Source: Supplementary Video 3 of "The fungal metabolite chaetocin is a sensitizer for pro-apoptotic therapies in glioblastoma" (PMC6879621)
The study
The authors test how compounds that target chromatin regulators, among them the fungal metabolite chaetocin, affect the response of human glioblastoma cells to TRAIL, a ligand of death receptors DR4/DR5 that can trigger apoptosis.

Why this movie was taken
It is one of a set of four live-cell movies of U87MG glioblastoma cells (untreated control, chaetocin alone, TRAIL alone, both together). This one is TRAIL alone, 100 ng/ml. The image is a single greyscale transmitted-light field of cells in a culture well, with no fluorescent marker. It was taken with a 10x air objective at 37 °C and 5% CO2, starting right after the drug was added. The supplement gives one image every 6 min and 16 h of treatment, but the file has 448 frames, which would be about 45 h at that interval, so the true time per frame and total duration are unsure. No clock is printed. Scale bar 0.2 mm (lower right).

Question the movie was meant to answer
How do the number, shape and behaviour of the cells change, if at all, over time in TRAIL alone, and when?

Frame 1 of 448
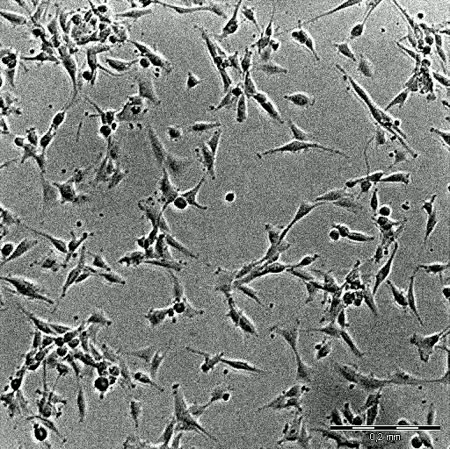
U87MG glioblastoma cells crawl over the culture well on long actin- and microtubule-supported processes, gripping it through integrin adhesions and tending to gather into strands and clumps. TRAIL has just been added. It is known to cluster DR4 and DR5 at the cell surface, so that FADD and caspase-8 assemble on their tails. Active caspase-8 can cut effector caspases directly or, through Bid, open the mitochondria to amplify the signal. c-FLIP, XIAP and Bcl-2 family proteins can stop this chain, and it may hardly start here: in other work U87 cells carried little surface DR5, no detectable DR4, and showed no caspase-8 cleavage after 24 h at 100 ng/ml [PMC4554544]. With no caspase or death marker, a cell's fate must be read from shape: dying cells would be expected to round up, bleb, shrink and detach.

At this starting point most cells are spread and attached, as spindles or with several tapering arms, and they leave much of the well bare, with room to migrate and divide. Many touch end to end or pile into knots. Some compact, round cells sit in these knots or alone, with small particles nearby. Since treatment has only begun, they probably reflect mitosis, loose attachment or earlier death rather than TRAIL; a single frame cannot separate these. They set the baseline for later counts.

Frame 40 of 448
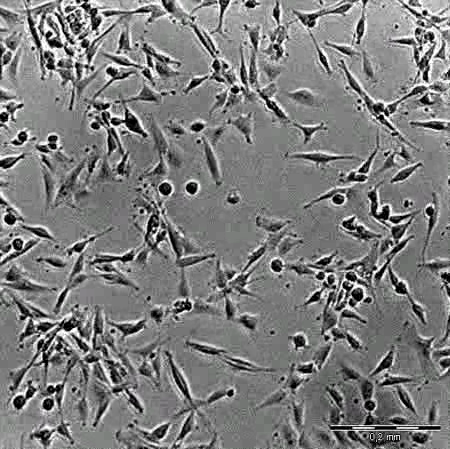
Most of the U87MG cells are still attached and motile, so TRAIL has not triggered a population-wide death response. Spindle cells keep remodelling their processes and changing neighbours. In the lower-left knot, several compact cells give way to elongated cells fanning outward, which supports loose attachment as one source of the early rounding. These cells are probably rebuilding integrin adhesions and pulling themselves out with actomyosin.

A minority do round up, more noticeably late in the interval. Near the centre, a spindle cell becomes a smooth sphere beside another that appears to have stayed round since the start, and compact, refractile cells stand out more in the right-hand knot. Smooth rounding fits mitotic entry, but prolonged rounding fits it less well. One lumpy cell below the centre may be blebbing. Early caspase activation in a sensitive subset is therefore possible; respreading or daughter cells would argue for division, shrinkage and fragmentation for apoptosis.

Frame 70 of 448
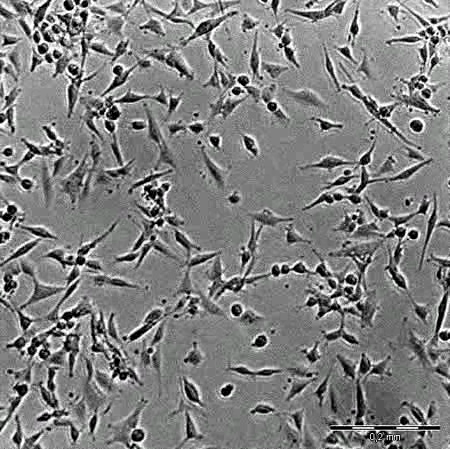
The U87MG population keeps dividing and crawling under TRAIL, so death-receptor signalling is still being held below a lethal level in most cells. Near the centre, the right-hand of the two spheres, which rounded by frame 34, splits into a close pair at about frame 54. The isolated sphere beside the right-hand knot, round by frame 40, becomes two adjoining bodies by about frame 64. Round cells at the lower left likewise become paired or lobed, then elongated cells spread in their place. Each of the two spheres stayed round for only 20–24 frames, which fits mitotic rounding and cytokinesis.

The left-hand central sphere behaves differently. Round since the start, it never shows a clear furrow; from about frame 62 it merges with neighbouring spindles, and by frame 70 a tight cluster of small dark bodies lies there. Blebbing death is plausible, though overlap with the new daughters hides part of it. The upper-left knot also holds more compact, refractile cells, and lumpy clusters form along the lower-left knot; these could be crowded daughters, loosely attached cells or early apoptosis. Another sphere, rounded by frame 50 near the right edge, has not yet divided or respread. Low receptor levels, c-FLIP or XIAP could protect the majority, but the movie cannot identify which.

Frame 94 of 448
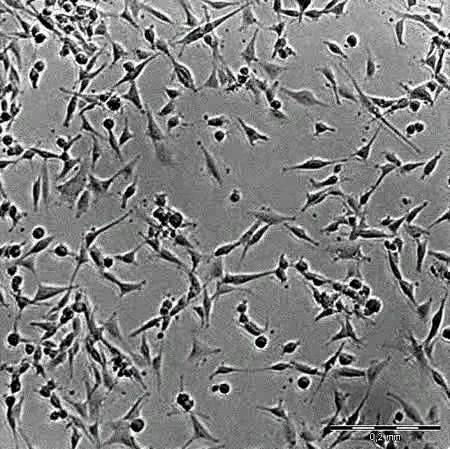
The U87MG cells continue to cycle under TRAIL, so death-receptor signalling still fails to stop most of them from dividing. The sphere near the right edge, left unresolved before, splits into two similar daughters by about frame 82. Below the centre, a spindle cell rounds by about frame 78 and becomes a close pair by frame 94, fitting mitotic rounding and then cytokinesis. New smooth spheres at the left and upper right have not yet declared their fate. The upper-left knot loosens, with fewer compact cells and more elongated ones, which weakens apoptosis as the explanation for its earlier rounding and favours reattachment.

A few cells remain suspect. In the upper left, a lumpy round cell stays knobby throughout without spreading, and the cluster left of centre gathers into swollen, refractile bodies. These may be blebbing or dying cells, possibly a TRAIL-sensitive minority, though piled, poorly attached cells could look similar. There is no obvious population loss.

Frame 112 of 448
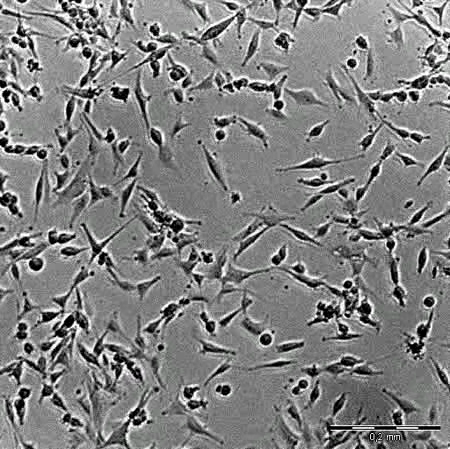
The U87MG population still divides and crawls under TRAIL, but a few cells now look as if death-receptor signalling has passed its brakes. Near the right edge, a broadly spread cell collapses between frames 98 and 100 into a knobby, dark mass that stays ragged to frame 112. Near the top, a cell gathers into a mass ringed by small protrusions, and the small lone cell near the centre, compact since the start, turns knobby. Abrupt collapse and blebbing fit effector caspases driving ROCK1-dependent actomyosin contraction, though background death unrelated to TRAIL could look the same.

Other cells round without declaring a fate. The upper-right sphere, unresolved before, does not divide: the spindle beside it draws in at about frames 102–106 and moves off as a separate round body, while the sphere itself becomes oval. Near the bottom, another cell forms a pair by about frame 103, fitting cytokinesis. At the left, a flat cell rounds by frame 100 and remains undivided. The earlier close pair below the centre has not respread, so its successful division is less certain. Cells left of centre partly fan out, favouring reattachment there, while the right-hand knot grows knobbier.

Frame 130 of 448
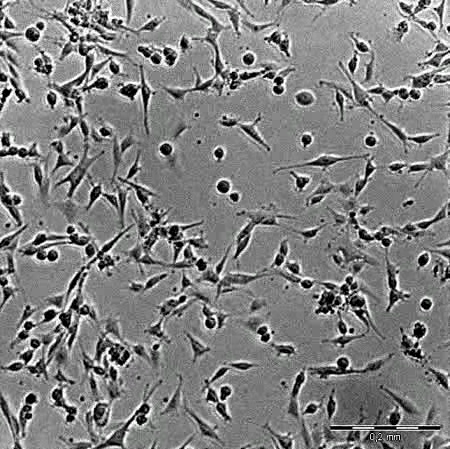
Many U87MG cells round up over this interval, and at least two complete division, so TRAIL still has not stopped proliferation. Near the centre, a long spindle cell draws in its processes by about frame 124 and becomes a smooth sphere; to its upper left, another rounds beside a pale, spread process or neighbour. Similar spheres appear right of centre. Their smooth outlines fit mitotic rounding, with integrin adhesions disassembled and the actomyosin cortex tensed, although early death-related rounding cannot be excluded. The sphere left unresolved at the left side splits into two by about frame 121, some 20 frames after it rounded, as does one below the centre by about frame 124.

Near the top, the mass ringed by protrusions re-elongates, so my apoptosis reading there now looks weak. The ragged mass near the right edge persists without respreading, and death remains likelier there. Upper right of centre, a flat fusiform cell pulls in its ends from about frame 121 and becomes a smooth, pale disc with an intact outline, which fits early rounding better than membrane failure. The right-hand knot stays crowded with compact cells. Any loss therefore remains confined to a minority.

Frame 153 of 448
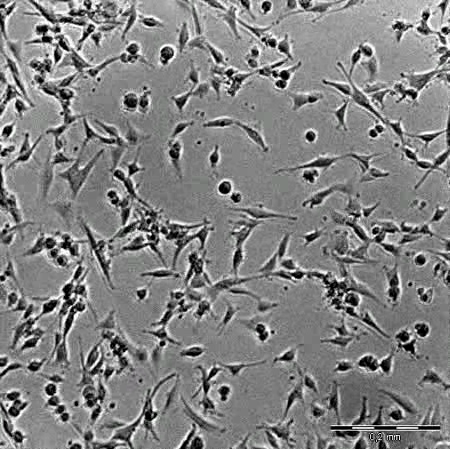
The U87MG cells keep completing division and spreading again, so TRAIL signalling still stays below a lethal level in most of them. The central sphere beside the pale process splits at about frame 141, and elongated cells occupy its place by frame 153, fitting cytokinesis followed by rebuilt integrin adhesions. Another sphere right of centre becomes a close pair late in the interval. The pale disc becomes a pair by frame 132 and then a spread cell. A small cell just above the large central sphere extends processes from about frame 149, arguing against death there, whereas the small irregular body touching that sphere stays compact.

A few cells remain better candidates for apoptosis. In the upper left, a knobby cell already compact for many frames stays so, and the spindle beside it contracts against it by frame 145; below the lower-left knot, a rounded cell turns lumpy beside a pale swollen body. Caspase-driven blebbing is plausible, though unproven. Compact cells also accumulate at the left. The large central sphere is still undivided 29 frames after rounding, about an hour if recorded images are 6 min apart; that is only slightly longer than the roughly 50 min from rounding to chromosome segregation reported for untreated U251 glioblastoma cells [PMC8306299].

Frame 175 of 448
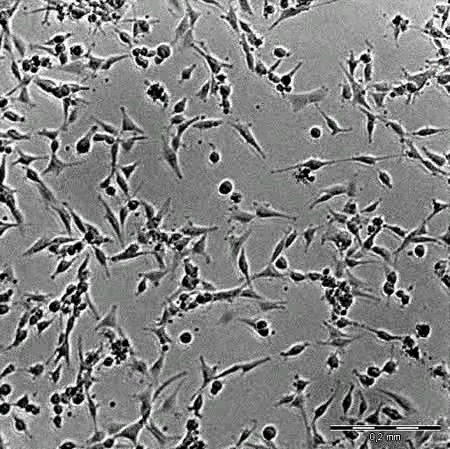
Death looks more convincing in a few U87MG cells, while most still crawl and respread under TRAIL. In the upper left, a large round cell and its knobby neighbour press together by about frame 168, then become one ragged, lumpy mass. Under the long spindle right of centre, a compact cell turns granular from about frame 164 and ends as a cluster of small bodies. Both fit caspase-driven blebbing and fragmentation, though whether TRAIL started it remains unproven without the control.

Elsewhere, rounding is reversible. The knot of compact cells at the left fans into elongated cells by about frame 168, and a lone round cell below it spreads by frame 175, probably by rebuilding integrin adhesions. Another spindle draws in to a smooth sphere by frame 175, possibly entering mitosis. The small cell above the large central sphere rounds again, so its earlier extension does not settle its fate. The large sphere is still undivided about 50 frames after rounding, and a second one right of centre has been round almost as long; both exceed the 20–30 frames of the clear divisions, so mitotic delay or failed attachment is likely. Cells now cover about 57% of the field, against about 61% near frame 76, so net spreading has paused without a collapse.

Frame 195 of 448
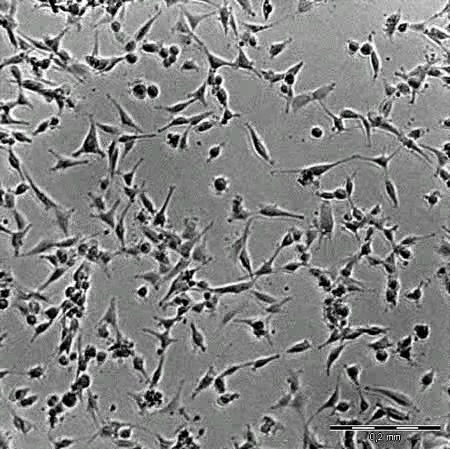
The U87MG cells mostly keep re-adhering under TRAIL, so death signalling still has not overwhelmed the population. The upper-left ragged mass that I called convincingly apoptotic instead sends out a spindle-shaped cell by about frame 182; by frame 195 two smooth round bodies lie side by side there, so fragmentation was the wrong reading. Left of them a compact cell flattens into a broad triangle, the lone sphere below the centre elongates, and the small central cell extends processes again, all probably through renewed integrin adhesion and actin-driven spreading.

The large central sphere tries to divide and fails. After nearly 60 frames round it pinches into two lobes at frames 180–182, turns ragged with a long protrusion by frame 187, and is one smooth sphere again by frame 193. A furrow that forms and then regresses is the likeliest reading. Beneath it, a neighbouring spindle reaches the small irregular body, and a granular column joins them from about frame 190, perhaps the start of its uptake.

Other cells contract. Above left of the centre, a spindle pulls in abruptly by frame 178 and becomes compact, lumpy bodies, while at the lower left a knobby, granular mass replaces a spread cell by about frame 188. Caspase-driven blebbing is possible in both, but the corrected case shows that lumpiness alone is weak evidence.

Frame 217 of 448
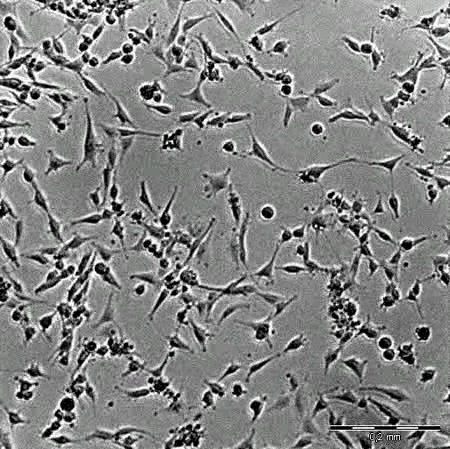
The U87MG cells still swing between rounding and re-adhesion under TRAIL, but more of them now contract into knobby masses that do not soon recover. Below the long spindle right of centre, another spindle thickens into swellings by frame 196 and is a chain of small round bodies by frame 208, fitting caspase-driven blebbing and breakup. Along the upper-right strand, a compact round cell settles onto a spindle at about frames 199–202 and the spindle's end becomes knobby. The lumpy mass above left of centre also persists. In the right-hand knot, a broad flat cell shrinks by frame 214, leaving thin retraction fibres; this could be early death, but rounding before division leaves the same fibres.

Recovery continues elsewhere. The large central sphere, after losing its furrow, extends protrusions by frame 199 and flattens into one polygonal cell by frame 213, so it was alive; spreading undivided after a failed furrow would leave a single tetraploid or binucleate cell. A spindle to its right rounds abruptly by about frame 213, and the small central cell rounds too, both possibly entering mitosis. The upper-left pair turns lumpy again, its fate still open.

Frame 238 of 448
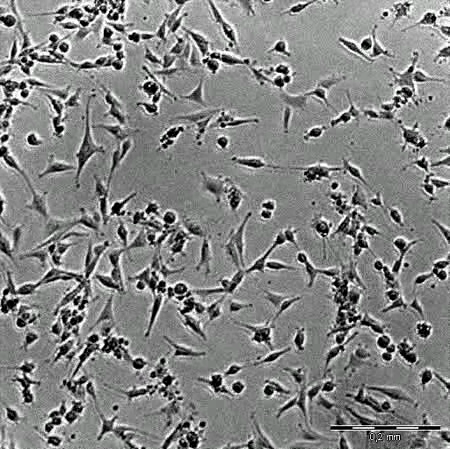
The balance is tilting toward death in parts of the U87MG population, while other cells still divide and respread under TRAIL. At the lower left, a strand of spindles gives way to clustered small round bodies by about frame 235, and the cell mass below it breaks into scattered small fragments from about frame 227. A large sphere nearby, round since about frame 190, turns into several knobby lobes at frames 227–230 and stays compact. Beside the central polygonal cell, the granular body left where a spindle met the small irregular cell shortens further by about frame 231. Caspase-driven ROCK1 activation, with blebbing and then fragmentation, is the likeliest cause, although loosening knots can also shed rounded living cells.

Survivors remain active. The smooth sphere right of the polygonal cell divides into a close pair by frame 237, fitting the suspected mitosis. The sphere farther up, round for more than 90 frames, elongates from about frame 230 without visibly dividing, so it has regained adhesion. The flat cell in the right-hand knot re-extends processes by frame 230, then rounds on its retraction fibres by frame 238, so it is alive. The polygonal cell stays spread. Other clusters in the knot do not recover, which strengthens the case for a sensitive minority, but linking this to TRAIL requires the control.

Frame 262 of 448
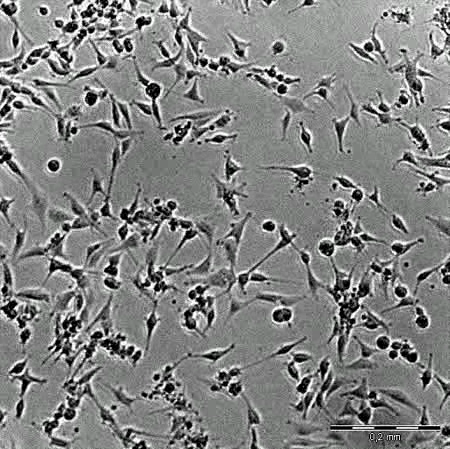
The U87MG cells still restore adhesion after rounding under TRAIL, so survival prevails in most, although clusters of rounded and fragment-like bodies persist. Below the centre, a many-armed cell contracts by about frame 246, forms a large sphere by frame 250, then becomes two-lobed by about frame 258, fitting mitotic rounding and late cytokinesis. Two rounded cells farther down spread into elongated shapes by about frame 258, and compact cells upper right of centre lengthen, probably through renewed integrin adhesion and actin-driven protrusion. The rounded flat cell of the right-hand knot slips free as a large, smooth sphere by frame 262, so it is probably entering mitosis rather than dying.

The close pair right of the polygonal cell does not separate cleanly: it is one oval at frames 244–246, two-lobed again at frames 249–252, and one oval body by frame 262. Overlap could hide a daughter, but a regressing furrow is likely. The polygonal cell moves onto the granular mass, and branched processes spread around it by frame 260. The granules remain in the middle, so the processes may belong to the polygonal cell rather than show that the mass recovered.

Rounded bodies gather below left of centre, and the lower-left fragments do not recover. Caspase-driven death in a minority remains plausible, without obvious population loss.

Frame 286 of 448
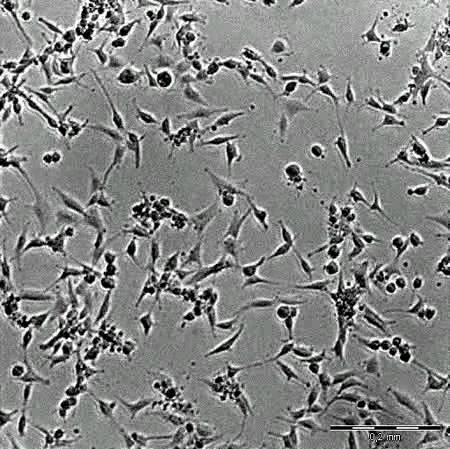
Division, migration and local collapse continue side by side in the U87MG population, so TRAIL still leaves most cells viable. The isolated sphere at the left, round by frame 248, splits into two by frame 265, and the large sphere beside the right-hand knot gives two bodies by about frame 277. The two-lobed cell below the centre ends as a round lobe beside an elongating one, supporting cytokinesis with one daughter regaining adhesion. Right of the polygonal cell, the body that had pinched in two moves off as a single spindle by frame 268, which favours failed cytokinesis. Below left of centre, a spindle cell frees its long rear process from a cluster by about frame 286, probably by releasing integrin adhesions while actomyosin pulls in the tail.

Upper right of centre, the long spindle draws in its tail between frames 278 and 286 and becomes a smooth sphere. The small bodies clinging to it are the remains of the cell that fragmented under it much earlier, so they are not evidence that the spindle itself is blebbing, and mitotic entry is likelier. The right-hand knot condenses into finely granular material, and clusters below left of centre stay beaded. Two large round cells in the upper left, one of them a broad triangular cell that drew in by about frame 262, neither divide clearly nor respread, so mitotic delay or failing attachment remains possible.

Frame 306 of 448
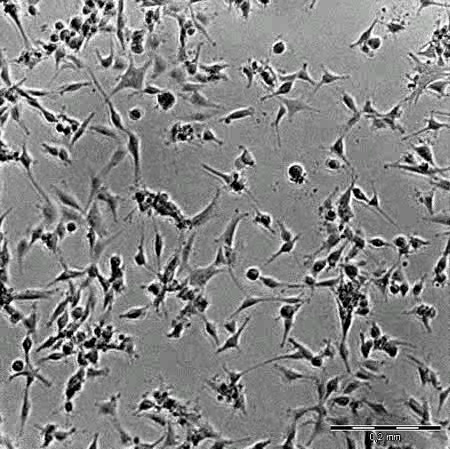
The U87MG cells mostly resolve their rounding by spreading again, so TRAIL still leaves the majority able to divide and adhere. The two round daughters at the left lengthen from about frame 293 into neighbouring spindles, supporting a completed division followed by renewed integrin adhesion. One of the two large round cells in the upper left flattens into a broad polygonal cell by about frame 296 without visibly dividing, which favours temporary loss of adhesion or, as a guess, mitotic slippage. Its neighbour stays round and becomes more knobby, keeping delayed mitosis and early death possible. Several rounded cells at the lower right also regain processes.

Other cells contract: a spindle left of centre draws in quickly around frame 303 and is round by frame 306, perhaps entering mitosis. The smooth sphere upper right of centre stays round with old fragments still stuck to one side; at about 23 frames since it rounded, mitosis remains the simplest reading. The cluster below left of centre compacts and more round cells crowd the upper-left knot, but crowding or poor attachment could explain both.

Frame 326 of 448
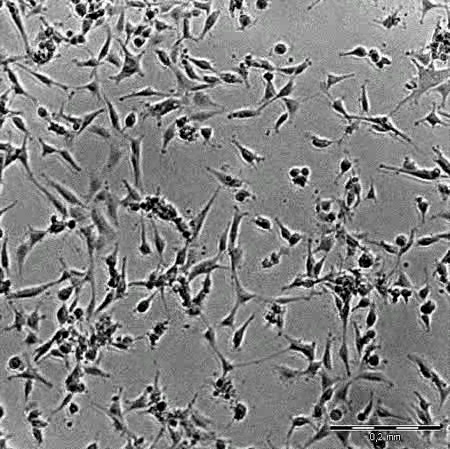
The U87MG cells keep recovering from rounding under TRAIL, while small numbers contract and turn granular. In the upper left, the large knobby cell whose fate I left open lengthens and flattens by about frame 319 without visibly dividing, arguing against death there. Compact cells in the neighbouring knot also give way to spindles, fitting renewed integrin adhesion.

The smooth sphere upper right of centre divides at about frames 311–313 into three bodies, two alike and a third, larger one on the side that carries the old fragments. It had been round for nearly 30 frames, within the range of the ordinary divisions here, and a multipolar spindle is the likeliest cause, since many tumour cells carry extra centrosomes. The lone sphere just right of centre becomes paired by about frame 322, probably through cytokinesis.

To its lower right, the round partner of the earlier two-lobed cell, which never respread beside its elongated sister, breaks into a lumpy cluster between frames 319 and 325, while below left of centre a compact cell turns beaded. Caspase-driven blebbing is plausible in both. Granular bodies persist in the lower-left and right-hand knots, without obvious population loss.

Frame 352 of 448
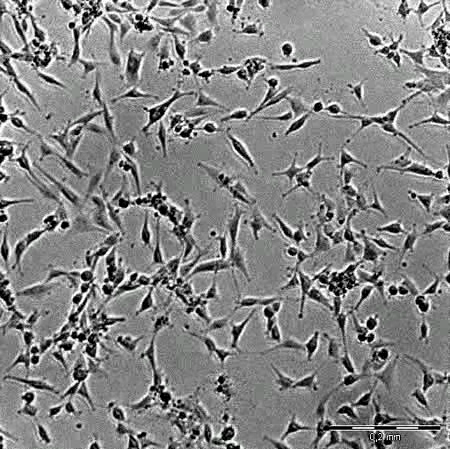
The U87MG cells again show that rounded or divided bodies can be alive, so TRAIL still spares most of the population. Upper right of centre, the cluster of three bodies sprouts arms by about frame 339; two become star-shaped or spindle cells by frame 352, while the third also puts out arms but keeps the dark granules. Division into three is therefore likely, with at least two daughters rebuilding integrin adhesions and actin protrusions. At the lower left, a large sphere that had been round for more than 60 frames becomes two bodies by about frame 346, one of them already elongating, so even a long delay need not end in death.

Below left of centre, a long spindle stretches between the beaded cell and the cluster beneath it from about frame 339, which weakens my death reading, although a knobby remnant stays at its upper end.

Death remains plausible elsewhere. The granular ball upper left of centre, which never respread after its abrupt collapse, loosens into many small bodies, and the isolated cluster below the centre stays fragmented without respreading. Both fit caspase-driven breakup in a minority; the lone upper sphere is still undivided.

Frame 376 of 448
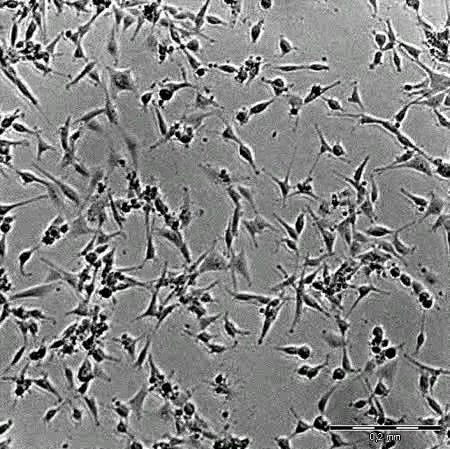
The U87MG cells still adhere and migrate under TRAIL, while a few more break down into clusters of round bodies. The lone upper sphere extends a process by about frame 368 and ends as a teardrop-shaped cell without visibly dividing, so temporary loss of adhesion or mitotic slippage fits better than death. Upper right of centre, two of the three sister cells move apart on long, thin processes, strengthening the case that they are viable; the third shortens around its dark granules, so its fate is less certain.

At the left, an elongated strand whose upper end already carried round bodies becomes beaded from about frame 368; by frame 376 a tight cluster of round bodies lies apart from an intact spindle neighbour. Caspase-driven blebbing in one or two cells is likely, though rounded living cells could cluster similarly. Another granular cluster builds up near the top, below the teardrop cell. The lower-left strand also condenses into granular clumps from about frame 364. The isolated cluster below the centre remains fragmented, making it one of the stronger candidates for death. Spread cells still predominate, so any lethal TRAIL response remains confined to a minority.

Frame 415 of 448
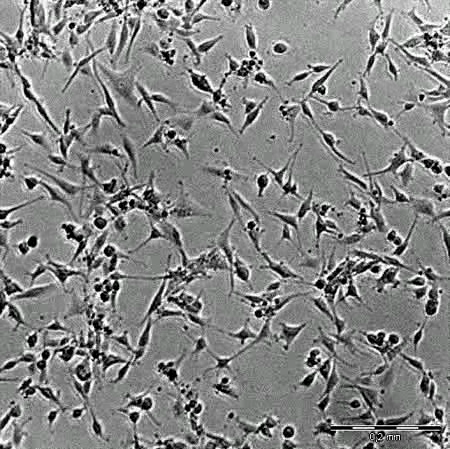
The U87MG cells go on crawling, rounding and respreading under TRAIL, while persistent clusters of compact bodies build up mainly at the lower left. The granular strand there loosens from about frame 389; some elongated cells move clear, but small round bodies stay scattered along its line. Just above, a dark sphere and its neighbours become a tight group of several round bodies by frame 409. Caspase-driven blebbing and fragmentation are plausible, although an earlier cluster like this respread as living daughters. The tight cluster at the left has not respread, and the isolated one below the centre remains fragmented, which strengthens the case for death in both.

Recovery and cycling continue elsewhere. Elongated cells emerge from the right-hand knot, and a sphere above it appears as a close pair by frame 409, probably after cytokinesis. The upper teardrop cell flattens by about frame 389, then rounds again undivided, so its recovery was not lasting; unstable adhesion or mitotic re-entry could explain this. Spread cells still predominate.

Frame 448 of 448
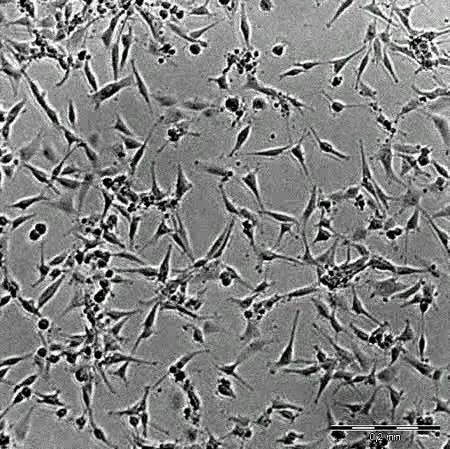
The U87MG cells end the movie mostly attached and spread, covering about 65% of the field, so 100 ng/ml TRAIL alone has not produced a population-wide death response. Some still round and regain adhesion: at the lower left an elongated cell draws in to a smooth sphere by about frame 433, and two large spheres appear in the upper centre, one by about frame 433 and the other by frame 445. They may be entering mitosis, but the movie ends before showing their fate. Elongated cells emerge from the lower-left knot around frame 443, and rounded cells lower right of centre give way to spread ones, probably through renewed integrin adhesion.

Death remains plausible locally. Part of the upper-right strand becomes beaded, and compact bodies at the lower left and below the centre do not recover, fitting caspase-driven fragmentation. The left-hand pair stays round, too long for a clean division. Scarce surface receptors, reported for U87 cells [PMC4554544], or brakes such as c-FLIP, whose overexpression reversed TRAIL-induced death in sensitised U87 cells [PMC6370806], could protect the majority; the movie cannot choose between them, and attributing the scattered losses to TRAIL needs the untreated control.

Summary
U87MG cells migrate by extending actin-rich processes and gripping the well through integrins. They round to divide, then rebuild adhesions. TRAIL is known to cluster DR4/DR5 and activate caspase-8; the signal can fail because U87 cells carry little DR5 and no detectable DR4 [PMC4554544], or because c-FLIP, XIAP or Bcl-2 proteins block it. Under TRAIL alone, most cells kept crawling, dividing and respreading from frame 1 to 448. Clear divisions occur at about frames 54, 64, 79, 120, 141, 265, 277, 322 and 406.

A few cells collapsed or broke up for good: one near the right edge at frames 98–100, one under the long spindle at about frame 164, one upper left of centre at frame 178. Many other round or lumpy cells recovered. Every third frame is a recorded image and the two between are blends of its neighbours, so 448 frames hold about 150 images; at the stated 6 min this is about 15 h, or 2 min per frame. Rounding before most divisions lasted 17–32 frames, so about 35–65 min, close to the 50 min reported for untreated U251 glioblastoma cells [PMC8306299].

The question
TRAIL alone did not stop or kill the population. Cell-covered area rose from about 55% of the field to 61% near frame 76, slipped to 56–58% through frames 148–292 (about 5–10 h), then recovered to 65%. In the untreated movie it rose steadily from about 59% to 72%; with chaetocin plus TRAIL it peaked near frame 76 and fell to about 45% by frame 220, leaving mostly compact, detached-looking bodies. So spreading or growth paused under TRAIL alone and some cells died, without the synchronous collapse of the combination. Area is not a cell count, and each condition is one field, so the pause could reflect piling-up or local density. Compact knots of round cells also occur in the untreated well, so shape alone overestimates death. The size of any TRAIL-specific loss and the protein or receptor level responsible remain open; a death marker and repeated fields would settle them.

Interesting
1. The large sphere near the centre rounds by frame 124, pinches into two lobes at frames 180–182, becomes one sphere again by frame 193 and flattens as a single cell by frame 213. Failed cytokinesis is likely, giving a tetraploid or binucleate cell; confidence in the furrow and its loss is good. Another cell pinches at frame 237 and leaves as one spindle by frame 268, with moderate confidence. H2B and membrane reporters would test this, with counts in untreated cells showing whether TRAIL matters.

2. The long spindle upper right of centre rounds by frame 286 and divides into three bodies by frame 313; by frame 352 at least two are spreading cells. Multipolar division is likely, with moderate to good confidence; a hidden neighbour is the alternative. Tubulin and centrosome imaging, then karyotyping of daughters, would test it.

3. Dead-looking fragments stay with living neighbours. Remains of the cell that broke up at about frame 164 cling to the long spindle until it divides, and a small irregular body becomes a granular mass joined to a spindle at frames 190–213. Neighbours may be engulfing dying cells, or the fragments may simply stick; the contact is clear, the uptake a guess. Caspase-3 and pH-sensitive labels with phagocytosis inhibitors would distinguish these.

